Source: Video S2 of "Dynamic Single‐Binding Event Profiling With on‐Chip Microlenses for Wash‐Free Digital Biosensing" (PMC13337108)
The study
The authors build a chip carrying an array of 52 µm high-refractive-index glass microspheres (microlenses) and use it in a sandwich immunoassay for cardiac troponin I (cTnI), a heart-attack marker. Capture antibodies coat the chip; detection antibodies are carried by 80 nm gold nanoparticles. The sample is premixed with the labelled antibodies for 10 min, then loaded. No cells are present.

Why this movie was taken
It shows an assay with 5 pg/mL cTnI; a companion movie shows 0 pg/mL. It is a single greyscale bright-field view, apparently through one microlens (40×, NA 0.55 objective, white LED). Light scattered by a gold nanoparticle appears as a bright spot. The opening text gives the cTnI concentration; the lower-right clock shows minutes:seconds, about 19 min in all. Playback is 10× real time; the assay's stated acquisition interval is 2 s. No scale bar is visible in the frames supplied. Whether the sample is in buffer or serum is not stated for this movie.

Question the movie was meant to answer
How do the number, position and persistence of nanoparticle spots at the chip surface behave over the observation period at this cTnI concentration?

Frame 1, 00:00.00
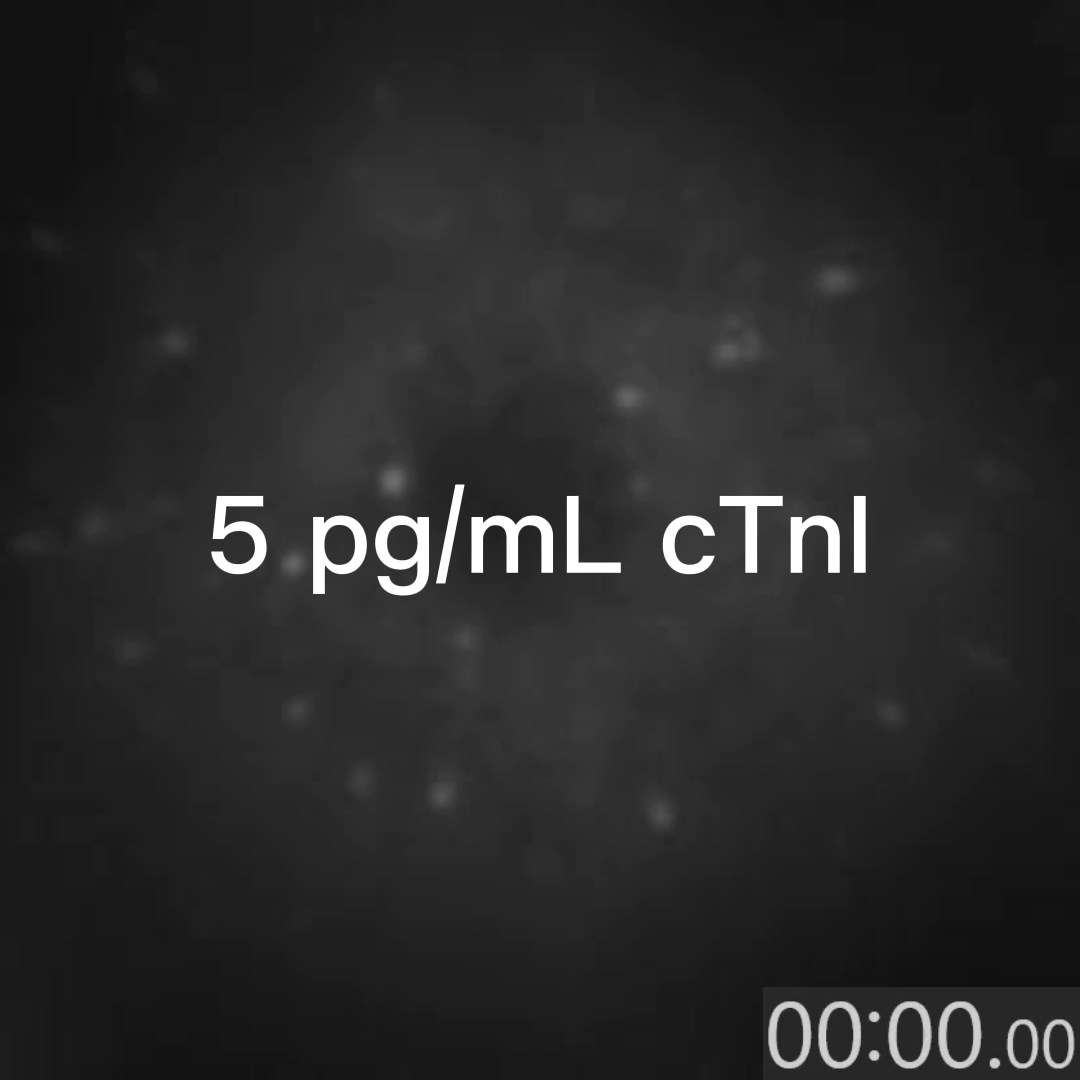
The system is a sandwich immunoassay in which single molecular captures are meant to become countable. cTnI, a cardiac muscle protein that leaks into blood when heart cells are damaged, is bound at one site by a detection antibody on an 80 nm gold nanoparticle and at another by a capture antibody on the chip. At 5 pg/mL, cTnI (about 24 kDa) is only near 0.2 pM, so most nanoparticles probably carry none. Premixing lets cTnI load onto the gold first; diffusion then brings particles to the surface, where a completed sandwich should hold a particle in place, while a particle without antigen should touch only briefly or stick nonspecifically. The movie will probe this through when particles arrive, where they stay and for how long.

At clock zero the surface is already populated: roughly twenty discrete scattering spots of unequal brightness lie scattered across the lens view, some partly hidden by the title. They may be particles captured between loading and recording, nonspecifically stuck particles, particles passing close to the surface, or fixed scatterers on the chip. One frame cannot separate these, because gold scatters the same light whether or not cTnI links it to the chip; persistence will be the first test.

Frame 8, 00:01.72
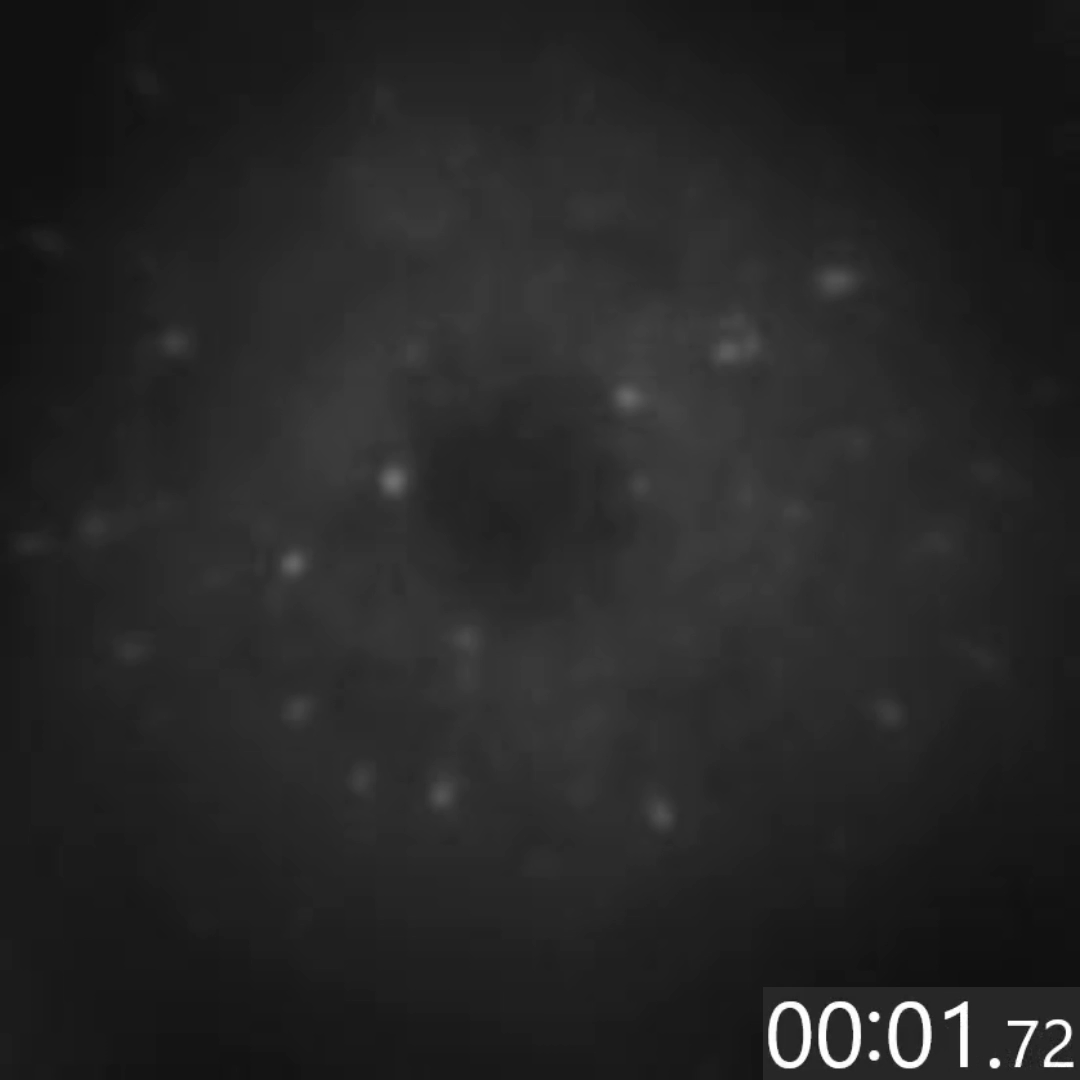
No capture or release is evident over these 1.7 s: every clear nanoparticle spot that could be seen at clock zero is still in its place, including both members of the close pair. A free 80 nm gold particle in water should diffuse at roughly 5 µm²/s, wandering about 6 µm sideways in this time and also drifting out of focus. Collective stillness therefore argues that most of these scatterers are held at the surface rather than passing by.

The support is limited, because the interval is shorter than the stated 2 s between acquisitions, so both frames could derive from the same exposure. Slight brightness differences are no larger than compression could produce. Even true immobility would not identify the tether: a cTnI sandwich, nonspecific adhesion and a fixed chip defect would all sit still this long. Minutes of persistence, and the 0 pg/mL comparison, will say more.

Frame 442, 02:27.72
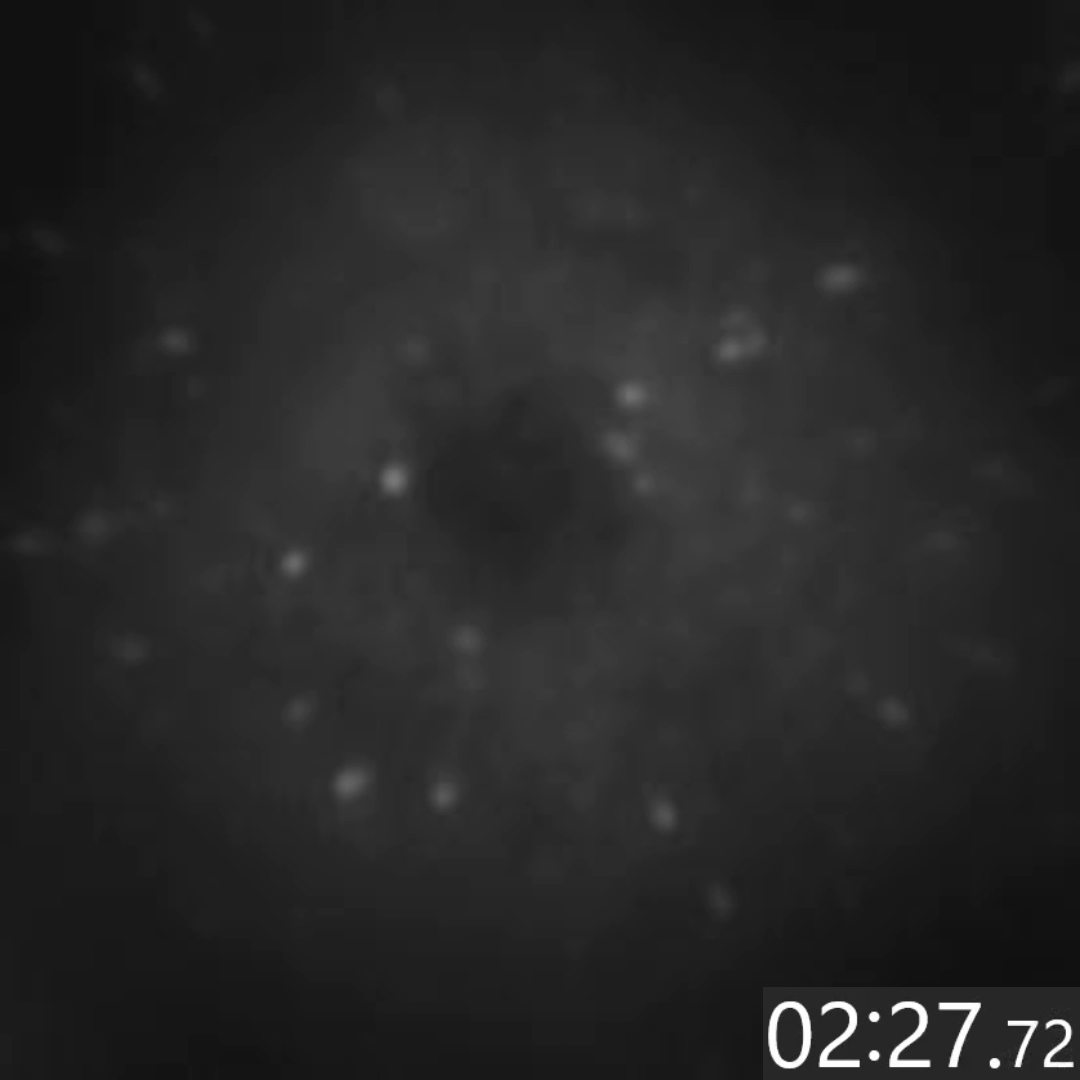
The surface is now gaining nanoparticles one at a time and losing none that can be clearly followed. One settles near the lower rim within the first 26 s. Between about 50 and 74 s, a dim spot low on the left abruptly brightens, broadens and shifts slightly while its neighbours do not, so a second particle probably landed beside the first, too close to separate. Another appears by 2:04 at the edge of the dark centre, between two older spots. All three signals last to the current frame.

These late arrivals cannot be fixed chip defects; diffusion probably delivered the particles. The older spots' persistence over 2.4 min strengthens the case for immobilisation. Staying put fits a cTnI sandwich, since antibody pairs of high affinity typically release over minutes to hours, but firm nonspecific adhesion would look identical. Contacts of only a few seconds could have been missed.

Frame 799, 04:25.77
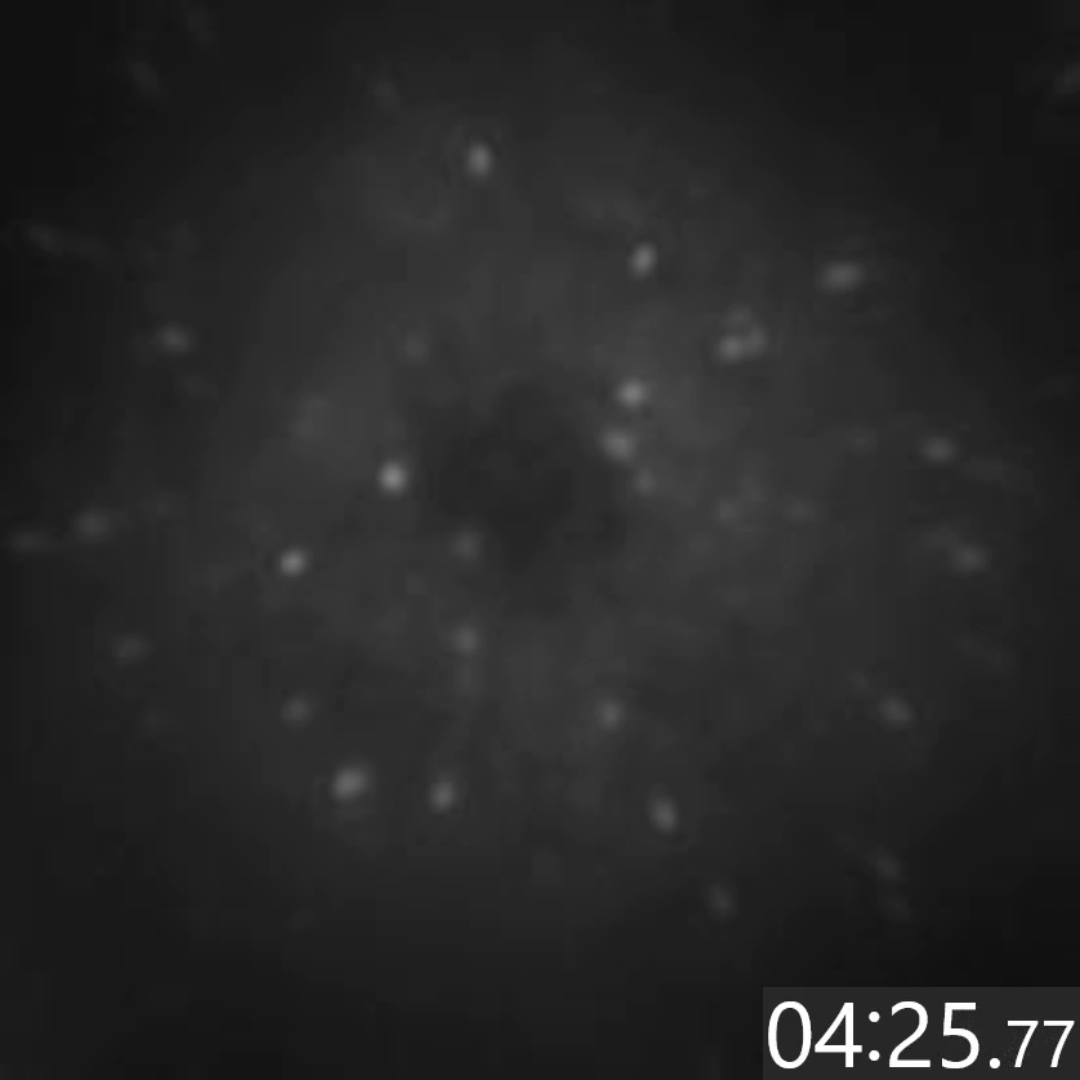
The surface keeps accumulating immobilised nanoparticles, with no clear loss among those already held. One arrives near the right rim by 2:45, beside an older spot. Two more, well apart in the upper part of the lens view, appear between 2:46 and 3:06, and another below the dark centre by 3:46. All four then stay in place, far longer than a passing particle would. Brighter arrivals at the right and lower-right margins have been present for less than 20 s. A dim spot at the dark centre's lower-left edge is in the latest acquisition only, so it could equally be a particle caught in passing.

The scattered positions and irregular timing suggest separate chance encounters rather than one site seeding a cluster. Arrivals look more frequent than before, but counts this small do not establish acceleration. Diffusion may not act alone: 80 nm gold sinks at roughly 4 µm per minute in water, so settling could help if the chip forms the floor. Persistence rules out fleeting contact, but still does not show that cTnI forms the link.

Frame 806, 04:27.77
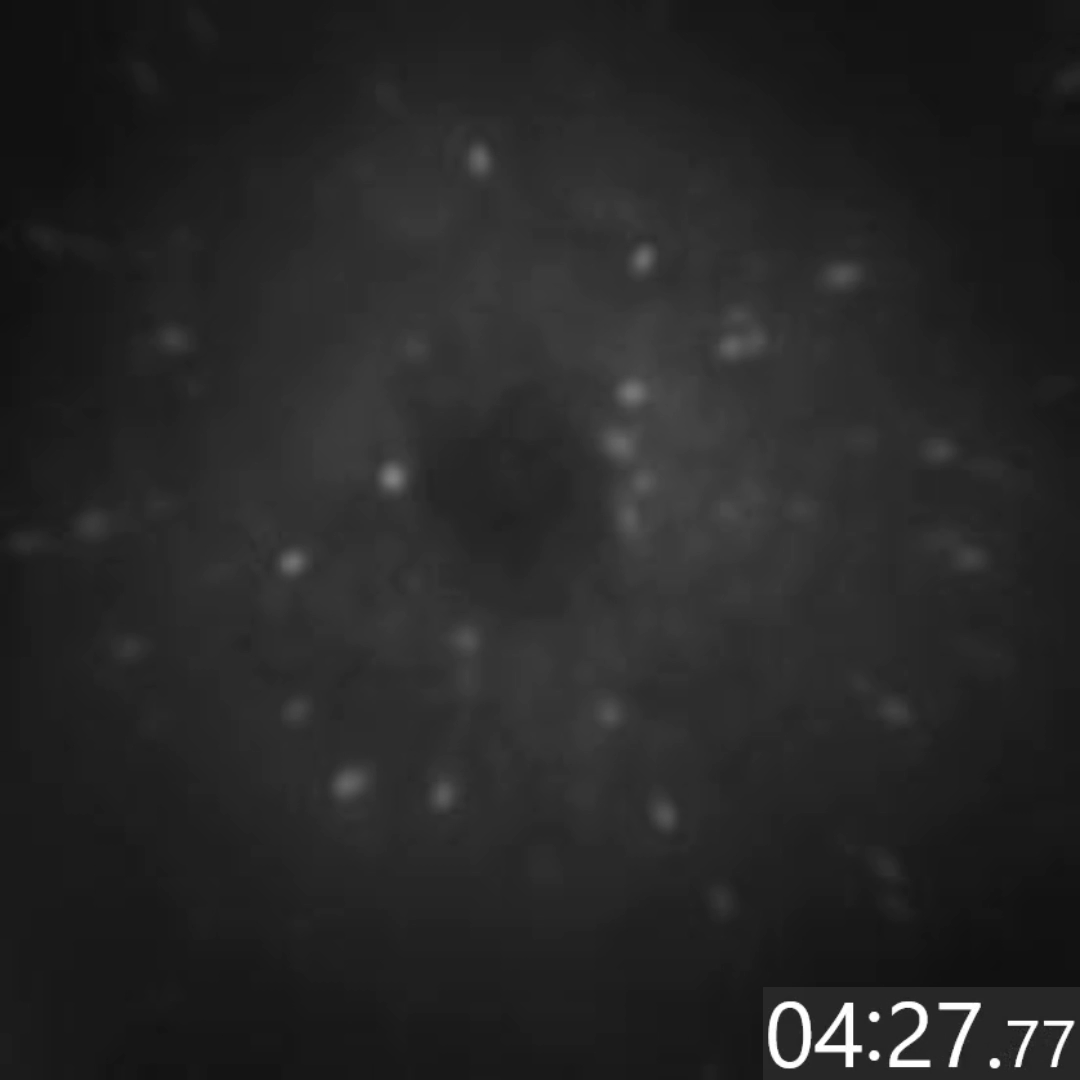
The surface now shows its first clear passing visitor rather than a release. The dim spot at the lower-left edge of the dark centre was absent two seconds before 4:25, present in that single acquisition, and is gone at 4:27, while its longer-held neighbours keep their places and brightness, so a focus or lighting change does not explain it. A stay shorter than about 4 s is expected when a nanoparticle merely passes near the chip or touches it weakly, for instance because it carries no cTnI; nothing shows that a bond formed and broke.

In the same two seconds, a dim, elongated spot appears at the right edge of the dark centre, below the older spots there. This may be a new arrival, or the same particle after diffusing across, since a free 80 nm particle can wander several micrometres in this time. Its elongation could reflect motion during the exposure, so its capture is unproven. Persistence is beginning to separate held particles from visitors: the held ones have stayed for minutes, whereas this one did not last beyond a single acquisition.

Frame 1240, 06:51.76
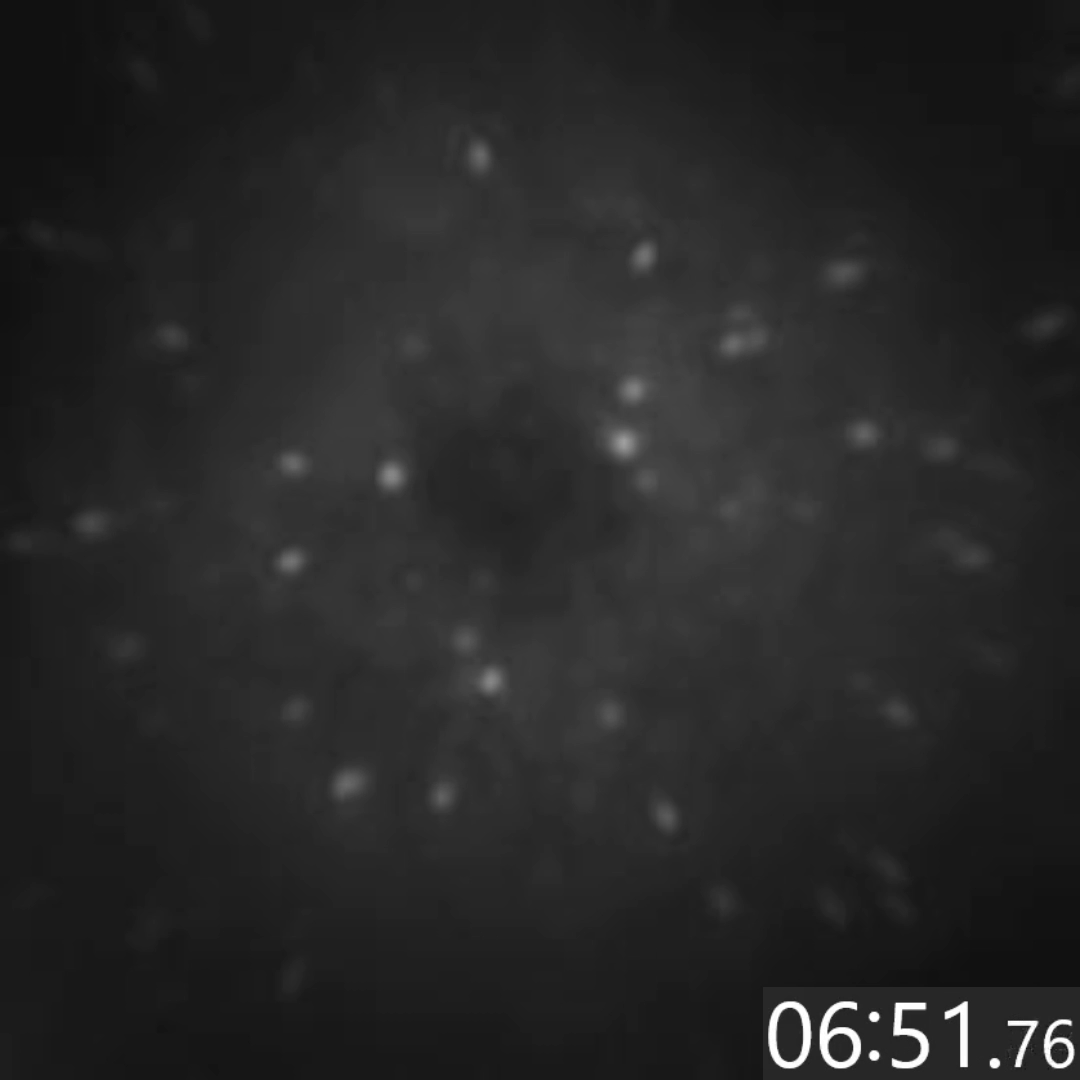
The surface keeps gaining held nanoparticles while visitors pass through. The dim, elongated spot beside the dark centre lasts for only one acquisition. Two seconds later it is gone, and the long-held spot just above it becomes brighter by about a third and broader. The visitor may therefore have landed within the optical blur of that held particle, which would make spot counts underestimate particle counts, although the identity of the two is a guess. Between about 5:04 and 5:36 the joint signal becomes brighter still, more compact and slightly displaced, as expected if the newcomer is pulled in more firmly or the original particle moves on its tether.

Particles reaching the upper right rim and the left side by 5:15, and the lower-left margin by 5:39, remain in place for over a minute. Two more arrive below the dark centre at about 6:30 and toward the right by 6:40; they have held for 10 to 20 s, longer than either visitor, though minutes would be a better test.

The older spots still show no clear loss, consistent with slow-releasing cTnI sandwiches but equally with firm nonspecific adhesion.

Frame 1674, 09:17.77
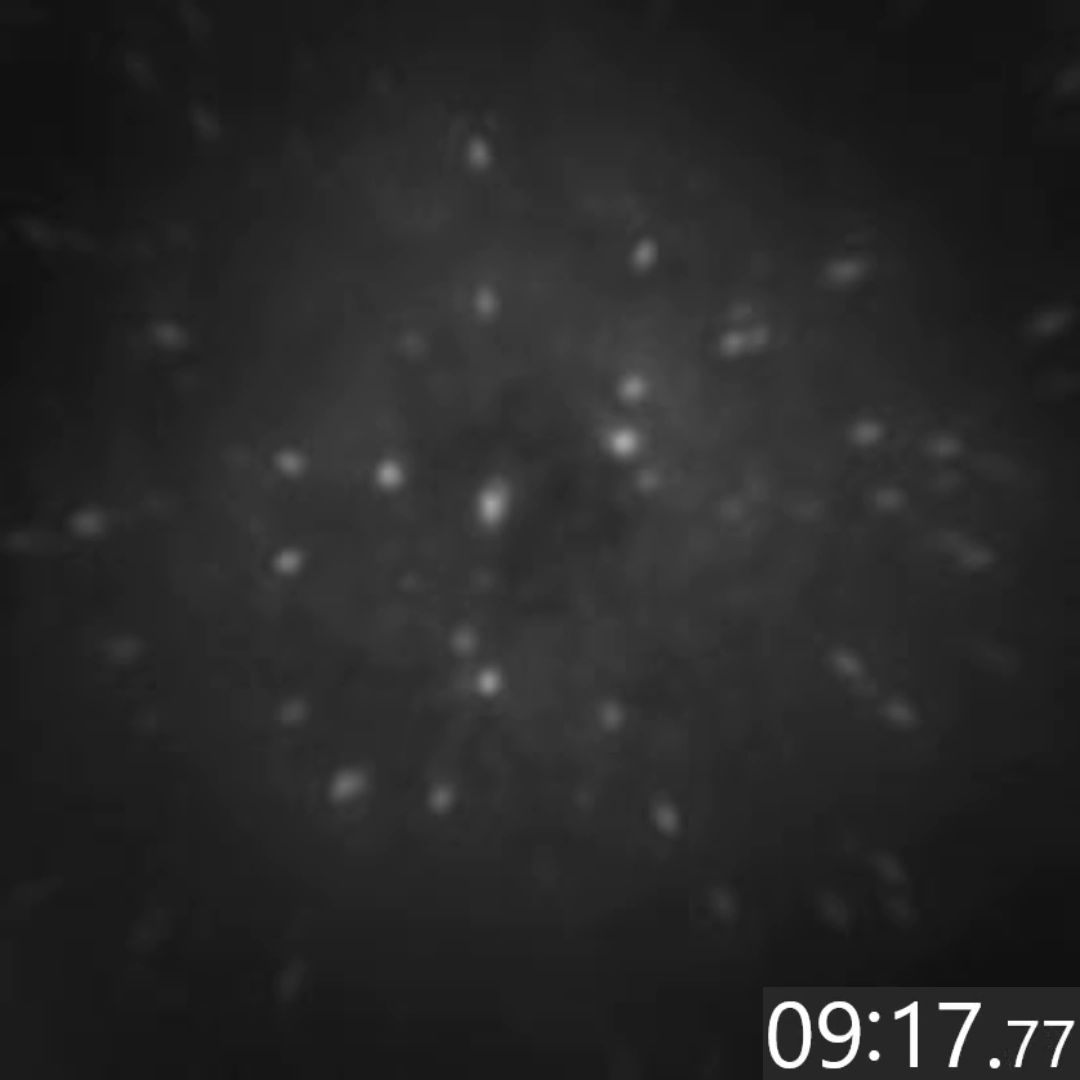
The surface continues to gain nanoparticles one by one, now including its formerly empty dark centre, while the clearly followed older spots stay held. A faint signal hovers there at 7:07, and by 7:10 a bright, elongated one is fixed in place and remains for two minutes, showing that this zone can retain particles too. Unlike the earlier dim visitor, its lasting elongation cannot be motion during one exposure. It may be two particles closer than the optical blur, a small gold cluster, or one particle distorted by the lens. Its signal rises by about a quarter between roughly 7:36 and 8:05, smoothly rather than in the single step that earlier landings gave, so a slow shift in height or focus fits better than a second landing.

Separate arrivals follow at the lower right by 7:41, then above the dark centre and near the right rim by 8:29; all three persist. Spread-out, irregular arrivals without visible departures fit diffusion-fed, slow-releasing capture, with no clear sign of saturation. Whether cTnI or nonspecific adhesion provides each link still requires comparison with the 0 pg/mL movie.

